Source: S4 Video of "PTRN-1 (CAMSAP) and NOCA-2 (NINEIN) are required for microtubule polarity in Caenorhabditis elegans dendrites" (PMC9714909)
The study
The authors use the PVD sensory neuron of living, anaesthetised C. elegans larvae to ask how microtubules in the growing anterior dendrite get their orientation, and what the microtubule minus-end binding protein PTRN-1 (CAMSAP) and the NINEIN homologue NOCA-2 do there. Earlier work had described RAB-11-positive vesicles that act as a microtubule organizing centre (MTOC) in this dendrite.

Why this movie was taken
To view PTRN-1 and the MTOC marker together in a developing PVD anterior dendrite. Magenta is mKate2::PTRN-1 expressed in PVD. Green is GIP-2::GFP, a γ-tubulin complex subunit tagged at its own gene; it is diffusely expressed in most tissues, so there is green background outside the neuron. Other figures mark autofluorescent gut granules; the round green spots here are not labelled. No mutant is named. Single merged panel, spinning-disk microscopy. The clock is min:sec, 00:00 to 10:00, 301 frames (about 2 s apart if evenly spaced). A white arrow is drawn on the frames. No scale bar or anterior/posterior label is visible.

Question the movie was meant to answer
Where are the PTRN-1 and GIP-2 signals relative to each other in the growing dendrite, and how does each behave over time?

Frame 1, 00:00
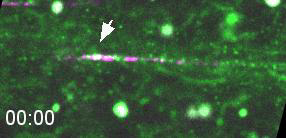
The PVD neuron is extending its anterior dendrite, whose microtubules must mostly end up with their minus ends toward the tip. Earlier work showed that RAB-11 vesicles near the growing tip carry γ-tubulin complexes and act as a mobile MTOC: microtubules nucleated there grow both ways, short runs toward the tip and longer ones back toward the cell body, and the vesicles advance with the growth cone (PMC7375809). GIP-2 therefore reports nucleation machinery. PTRN-1 (CAMSAP) binds minus ends and can protect them without nucleating, so it may mark microtubules after release from γ-tubulin. The movie asks whether the two proteins share a structure and move together.

At the start, the distal dendrite already holds both. The GIP-2 cluster at the arrow, presumably the MTOC, overlaps PTRN-1, but the match is partial: PTRN-1-rich stretches lie beside it, and a smaller GIP-2 patch sits between two of them. PTRN-1 continues as dimmer, separated patches along the process, as expected if minus ends are scattered along the shaft. On the presumed tip side PTRN-1 falls off sharply, but a faint trace continues well beyond the cluster, so the tip itself is not resolved and direction is unlabelled. The large round bodies outside the neurite are probably autofluorescent gut granules. One frame cannot show whether either protein moves.

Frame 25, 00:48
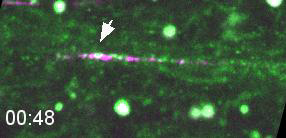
Over these 48 seconds the presumed MTOC is pausing: the GIP-2 cluster stays beside the arrow, and its slight shift is no larger than the drift of the surrounding tissue. Earlier work described RAB-11 vesicles advancing episodically with the growth cone, so a pause this short is compatible with a mobile MTOC but doesn't yet demonstrate one.

PTRN-1 also holds its ground. The two large patches, behind and partly overlapping the cluster, and a smaller one farther along the shaft persist throughout, which suggests that most PTRN-1 here sits on stationary structures, perhaps anchored microtubule minus ends, rather than being carried along. Fainter PTRN-1 patches in the proximal shaft vary in brightness, which could be exchange, brief binding or focus.

The proteins stay close but not identical: at the cluster, GIP-2 now borders the strongest PTRN-1, and a GIP-2 spot farther back lies just beside a PTRN-1 patch. This favours neighbouring pools over one uniform complex, although such small offsets are near the resolution limit.

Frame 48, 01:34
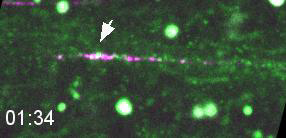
The presumed MTOC is still paused: the GIP-2 cluster keeps its distance from the smaller GIP-2 patch and the PTRN-1 patches behind it. The surrounding tissue slips slightly toward the presumed cell body past this part of the dendrite, so a very slow advance cannot be excluded. The cluster varies between elongated and compact, and by 01:18 to 01:26 it sits at the junction between two PTRN-1-rich patches. This supports neighbouring, partly overlapping pools, perhaps nucleation machinery beside minus ends that PTRN-1 holds.

The main PTRN-1 patches also persist in place, and GIP-2 still occupies the gap behind the first pair. The stretch around the MTOC looks more continuous as a small patch on its distal side becomes hard to separate from its neighbour; slight movement, exchange or focus could explain that.

Farther out, a faint, diffuse signal becomes a compact PTRN-1 spot with some GIP-2 by 01:34. It flickers at nearly the same site beforehand, so local binding or refocusing is likelier than arrival by transport.

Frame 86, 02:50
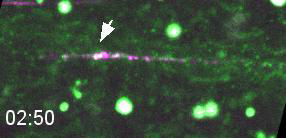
The presumed MTOC remains paused but its surroundings are being remodelled. The main GIP-2 cluster keeps its position relative to the smaller GIP-2 patch behind it; by 02:50 it overlaps the distal part of the neighbouring PTRN-1 patch, with the strongest GIP-2-poor PTRN-1 just behind. The pools therefore overlap more than a strict side-by-side arrangement would suggest.

PTRN-1 thins at the tip-side end of the stretch and shortens at its rear, while a separate patch containing both proteins appears by 02:38 in the gap where GIP-2 had dominated. PTRN-1 may be binding newly available minus ends there, but redistribution from the adjacent patch or a focus change is also possible.

PTRN-1 on the two sides of the MTOC creeps in opposite directions. Farther out, the small mixed spot shifts toward the presumed cell body, mainly from 02:00 to 02:24, then slows. In the shaft, one compact, GIP-2-poor PTRN-1 patch edges steadily tipward, against the tissue drift, while the larger patch ahead of it stays put, so this is not the whole dendrite moving. Sliding of short microtubules could move either, as could biased local exchange. Faint PTRN-1 is visible beyond the mixed spot at 02:50, so the neurite probably extends farther still; this alone doesn't show growth.

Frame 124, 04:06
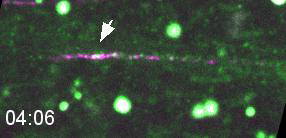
PTRN-1 is spreading and redistributing along the dendrite while the presumed MTOC stays paused. The main GIP-2 cluster remains beside the arrow, but from 03:02 through about 03:54 PTRN-1 lies on both sides of it, and by 04:06 the two overlap in one elongated stretch. Such an arrangement could reflect minus ends held close to the nucleation site. PTRN-1 also fills in on the presumed distal side from about 03:16, so new binding there is plausible, though sliding or focus could contribute.

Farther out, the small mixed spot becomes richer in PTRN-1 and shifts gradually toward the presumed cell body while the tissue beside it barely drifts, perhaps riding on a sliding microtubule.

In the proximal shaft, PTRN-1 patches lengthen and split, and a compact spot with little GIP-2 persists in place from 03:02. This strengthens the idea that PTRN-1 can hold minus ends away from γ-tubulin. Behind the cluster, GIP-2 outlasts the variable PTRN-1 signal, so the PTRN-1 binding I proposed there may be transient.

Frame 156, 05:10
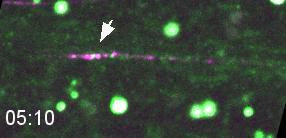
PTRN-1 continues to move toward the presumed cell body on the distal side of the MTOC, while the MTOC itself takes a small step the other way. The small distal PTRN-1 spot creeps toward the GIP-2 cluster from about 04:16 to 05:10, against the tissue drift. The patch between them closes onto the cluster by 04:28, leaving a clearer gap behind it. Cell-body-directed sliding of short microtubules carrying PTRN-1 at their minus ends would fit, with motors pulling or pushing them, but the microtubules are unseen and local exchange could mimic the second change.

The strongest GIP-2 shifts slightly tipward at about 04:08 to 04:24, a little more than the tissue beside it and away from the smaller GIP-2 patch behind, then holds until shortly before 05:10. Because its rear part fades as the front part stays bright, redistribution within the cluster could account for this as well as transport. From 04:28 GIP-2 is often a compact focus flanked by PTRN-1 on both sides, so the pools remain intermingled rather than identical.

At the smaller GIP-2 patch behind, PTRN-1 strengthens again by 05:10, consistent with recurring, transient binding. In the proximal shaft, one PTRN-1 patch fades while its neighbour and the compact GIP-2-poor spot stay in place, the latter dimming; here PTRN-1 behaves more like turnover on anchored microtubules, or focus change, than transport.

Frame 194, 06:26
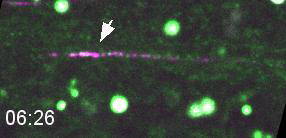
The presumed MTOC now makes its clearest advance, in two steps. The main GIP-2 focus moves toward the presumed tip from 05:10 to about 05:28, by roughly a quarter of the PTRN-1 stretch's length, pauses until about 06:08, then steps again by 06:24, while the tissue shows little net drift and the gap to the smaller GIP-2 focus behind widens. Steps separated by pauses are what earlier work described for GIP-2 in this dendrite (PMC7375809). The focus passes into the distal half of the PTRN-1 stretch, whose two ends barely shift. γ-tubulin may therefore move, probably on its vesicles, along minus ends already held by PTRN-1, although brightening of one unresolved GIP-2 spot as another fades could mimic this. The smaller GIP-2 focus behind also ends slightly more distal, separating from its PTRN-1.

The distal PTRN-1 spot stops creeping, then from about 06:16 closes quickly onto the main stretch. Farther out, faint PTRN-1 becomes visible from about 05:30 and condenses into a new spot that creeps steadily toward the presumed cell body through 06:26, repeating the earlier pattern; its direction argues against dendrite growth and suits sliding of short microtubules.

In the proximal shaft, PTRN-1 patches redistribute, and the compact GIP-2-poor spot dims and broadens, consistent with turnover, small movements or focus change.

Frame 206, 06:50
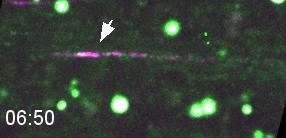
The presumed MTOC pauses again after its apparent advance. The main GIP-2 focus stays within the distal half of the PTRN-1 stretch, neither continuing far toward the presumed tip nor returning, which fits stop-and-go movement but cannot confirm that the earlier step was transport.

PTRN-1 retreats on the tip side. The distal end of the stretch loses PTRN-1 by 06:34 to 06:38, leaving paler spots with relatively more GIP-2; these then close onto the main stretch by about 06:42 to 06:46, while its cell-body end stays fixed. The outermost spot keeps edging toward the cell body, then dims and spreads by 06:50. Both could reflect sliding of short microtubules combined with PTRN-1 unbinding, although local exchange or focus change could look the same.

Behind the cluster, PTRN-1 gathers into a compact patch beside the smaller GIP-2 focus, with a gap on its proximal side. Farther back, the patches flicker without sustained travel, again favouring turnover.

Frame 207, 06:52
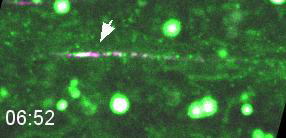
The dendrite shows no clear biological change in these two seconds. GIP-2::GFP does not surge at the MTOC: the gut granules and surrounding tissue brighten in the same step, so this is a change in illumination or display, and GIP-2 levels or GIP-2:PTRN-1 ratios cannot be compared across it.

Positions remain informative. The main PTRN-1 stretch stays in place, and the GIP-2 signal still fills its distal part, leaving the cell-body end richer in PTRN-1. This supports the continued pause of the presumed MTOC and the partial overlap of the two pools. A small PTRN-1-rich spot persists just beyond the stretch, toward the presumed tip. Behind it, GIP-2 foci lie between or beside PTRN-1 patches, as before. In the proximal shaft, the now paler PTRN-1 patches look more broken up, but with the brighter GFP signal this is not evidence that PTRN-1 has unbound.

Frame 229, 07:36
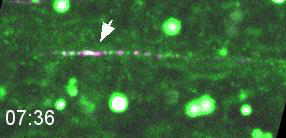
The presumed MTOC splits and its larger part moves backward. At first a focus containing both proteins separates on the tip side, from about 07:06 to 07:22, and then stays almost in place. From about 07:12 to 07:40 the main GIP-2 core then shifts toward the presumed cell body, by about as much as it had advanced since 05:20, although the tissue drifts slightly the other way; it ends nearer the middle of the PTRN-1 stretch. The distal edge of the PTRN-1 stretch withdraws with it, while the PTRN-1-rich rear end moves much less. Earlier work found GIP-2 movement mostly tipward, dispersing into several puncta when mobile, with dynein opposing the advance (PMC7375809). A brief dynein-driven retreat after part of the cluster detached would fit, but motors are unseen, and exchange among foci could contribute.

Beyond the detached focus, faint signal condenses into another mixed spot, which creeps toward the presumed cell body from about 07:18 to 07:36, against the slight tissue drift. The repeated direction favours sliding of short microtubules, though the microtubules remain unseen and the spot includes GIP-2 as well as PTRN-1.

In the shaft behind, two separate PTRN-1 patches become compact near existing sites, one especially by 07:28, which fits local binding on anchored minus ends more than long-range transport.

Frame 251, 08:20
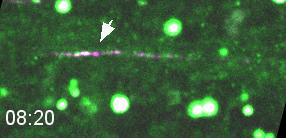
The presumed MTOC returns tipward and its region becomes continuous again, so the break-up and retreat I described at 07:36 were transient. Between about 07:46 and 08:00 the GIP-2-rich core moves back tipward by nearly the distance it had lost, and the distal edge of the PTRN-1 stretch advances with it; the PTRN-1-rich end behind shifts only slightly. The smaller GIP-2 focus behind and the tissue barely move, so the dendrite as a whole is not shifting. Shared motion at the front suggests the pools can be mechanically linked, perhaps through the same microtubules, but the smaller shift at the rear means not all PTRN-1 is carried along, and redistribution could mimic the step.

The separate mixed foci on its tip side lose definition from about 07:50. By 07:58 to 08:06 weaker PTRN-1 and GIP-2 signal bridges the gap, with more PTRN-1 there by 08:12. The returning core meeting the distal foci, new PTRN-1 binding between them or refocusing could all produce this.

Behind the stretch, the nearest PTRN-1 patch edges tipward by about 08:00, then stays put. The next compact PTRN-1 spot fades gradually from about 07:50, leaving a clearer gap by 08:18, while proximal patches re-form by 08:12 to 08:20. This again favours local turnover over long-range transport, though focus may contribute.

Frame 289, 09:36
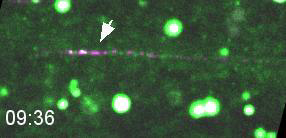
The presumed MTOC region breaks up again, into a row of foci that all carry PTRN-1. By 08:46 a mixed PTRN-1/GIP-2 focus stands apart on the tip side, with PTRN-1 richest at its outer end; it then draws together into one compact focus by about 09:24 without travelling, as fainter signal beyond it fades. Binding to a fixed structure therefore fits this focus better than sliding. GIP-2 shifts between this focus and the distal edge of the core: it peaks at that edge from about 08:36 to 09:12, then lies back within the core, so that by 09:36 it lies mainly in these two foci. The end nearest the cell body remains PTRN-1-rich, so the polarity of the overlap persists while the MTOC makes no sustained advance.

Behind it, PTRN-1 leaves its earlier patch and spreads into the gap. More proximally, a faint PTRN-1 patch is present by 08:46 and stays put until about 09:08, when it fades as a compact patch forms slightly nearer the tip, strongest near 09:16 to 09:24. This looks more like unbinding at one site and binding at the next than steady travel, although a short jump is possible. Faint PTRN-1 becomes traceable farther toward the cell body, perhaps through refocusing.

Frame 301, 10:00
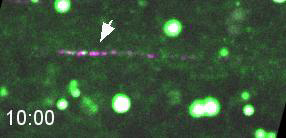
PTRN-1 builds up again on the tip side of the presumed MTOC, while the GIP-2-rich foci stay almost in place. A faint spot just beyond the outer mixed focus appears by 09:44, holds position and is PTRN-1-rich by 10:00. Gain at a fixed site suggests local binding to minus ends, or refocusing, rather than dendrite growth; weak signal already lay farther out. Unlike several earlier tip-side spots, this one does not creep toward the cell body.

GIP-2 remains concentrated in the two distal foci, both overlapping PTRN-1, while the PTRN-1-rich end behind them separates into two patches. In the shaft, one PTRN-1 patch fades from about 09:48 as the next becomes compact and GIP-2-poor at nearly the same site, favouring turnover.

Over ten minutes, then, PTRN-1 both overlaps GIP-2 at the MTOC and occupies separate shaft sites, consistent with minus ends near and away from nucleation machinery. The main GIP-2 signal ends tipward of where it began, by about half the length of the original PTRN-1 stretch, after uneven steps and one reversal. PTRN-1 occupies this new region too, but its boundaries mostly changed at other times, so the movie does not establish sustained co-transport.

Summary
The growing PVD dendrite needs microtubules with their minus ends toward the tip. Earlier work assigns nucleation to mobile RAB-11 vesicles carrying γ-tubulin, which advance in steps separated by pauses (PMC7375809). PTRN-1 can bind and protect minus ends. In this movie, GIP-2 and PTRN-1 share a distal cluster from 00:00, with PTRN-1 also scattered along the shaft. The cluster keeps its place relative to nearby dendritic patches until about 04:00, though PTRN-1 around it redistributes. GIP-2 then steps tipward: slightly near 04:15, clearly at 05:10–05:28, and again at 06:08–06:24. At 07:12–07:40 the cluster splits and its main part moves back toward the presumed cell body, returning by 08:00. It becomes continuous (07:58–08:20) and divides again (08:46–10:00).

Overall the main GIP-2 signal ends tipward by about half the original PTRN-1 stretch's length. The PTRN-1-rich region also ends farther tipward, but largely at other times: it fills in on the tip side and shortens at the rear mainly at 03:00–04:30, and its ends barely shift during the GIP-2 step at 05:10–05:28. The distal limit of signal shows no clear dendrite growth.

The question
Partly answered. PTRN-1 overlaps GIP-2 at the presumed MTOC throughout (00:00, 02:50, 07:36, 10:00), but the pools are not identical: PTRN-1 is often richer on the presumed cell-body side and also forms GIP-2-poor shaft patches (02:50, 10:00). Both end tipward relative to surrounding tissue, yet GIP-2 makes its largest step through PTRN-1 that stays nearly still (05:10–05:28). The GIP-2 core and the front of the PTRN-1 stretch do move together, back and forward, at 07:12–08:00. Coupling is therefore partial and intermittent. Shaft PTRN-1 mostly appears, fades or shifts locally; one patch creeps tipward at about 01:14–03:14. RAB-11, microtubules and anatomical direction are unlabelled, and the brightness change at 06:52 prevents ratio comparisons across it.

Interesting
1. Tip-side spots containing PTRN-1, sometimes with GIP-2, repeatedly creep toward the cluster (01:24–05:04, 05:30–06:42, 07:18–07:42). Short microtubules might be sliding toward the cell body. Confidence is high for the motion, low for the cause. Photoconverted tubulin imaged with PTRN-1, in wild type and motor mutants, would test this.

2. GIP-2 moves from the middle to the tip side of the main PTRN-1 stretch, leaving PTRN-1-rich signal behind (05:10–06:26, still so at 06:52 and 09:36). PTRN-1 may keep minus ends after γ-tubulin moves on. The reversal at 07:12–08:00 could reflect opposed motors. Confidence is moderate for the arrangement, low for hand-off or motors. Separate-channel imaging with RAB-11 and a plus-end marker, plus acute γ-tubulin, PTRN-1 or dynein depletion, could test the sequence.

3. Shaft PTRN-1 repeatedly fades and re-forms near earlier sites (07:50–08:20, 09:08–09:24, 09:48–10:00). Minus ends may be anchored while PTRN-1 exchanges; in other PVD imaging, PTRN-1 puncta were almost all immobile over 110 s (PMC3932522). Confidence is low to moderate because focus can vary. Photobleaching with a tubulin marker and z-stacks would distinguish exchange, sliding and defocus.

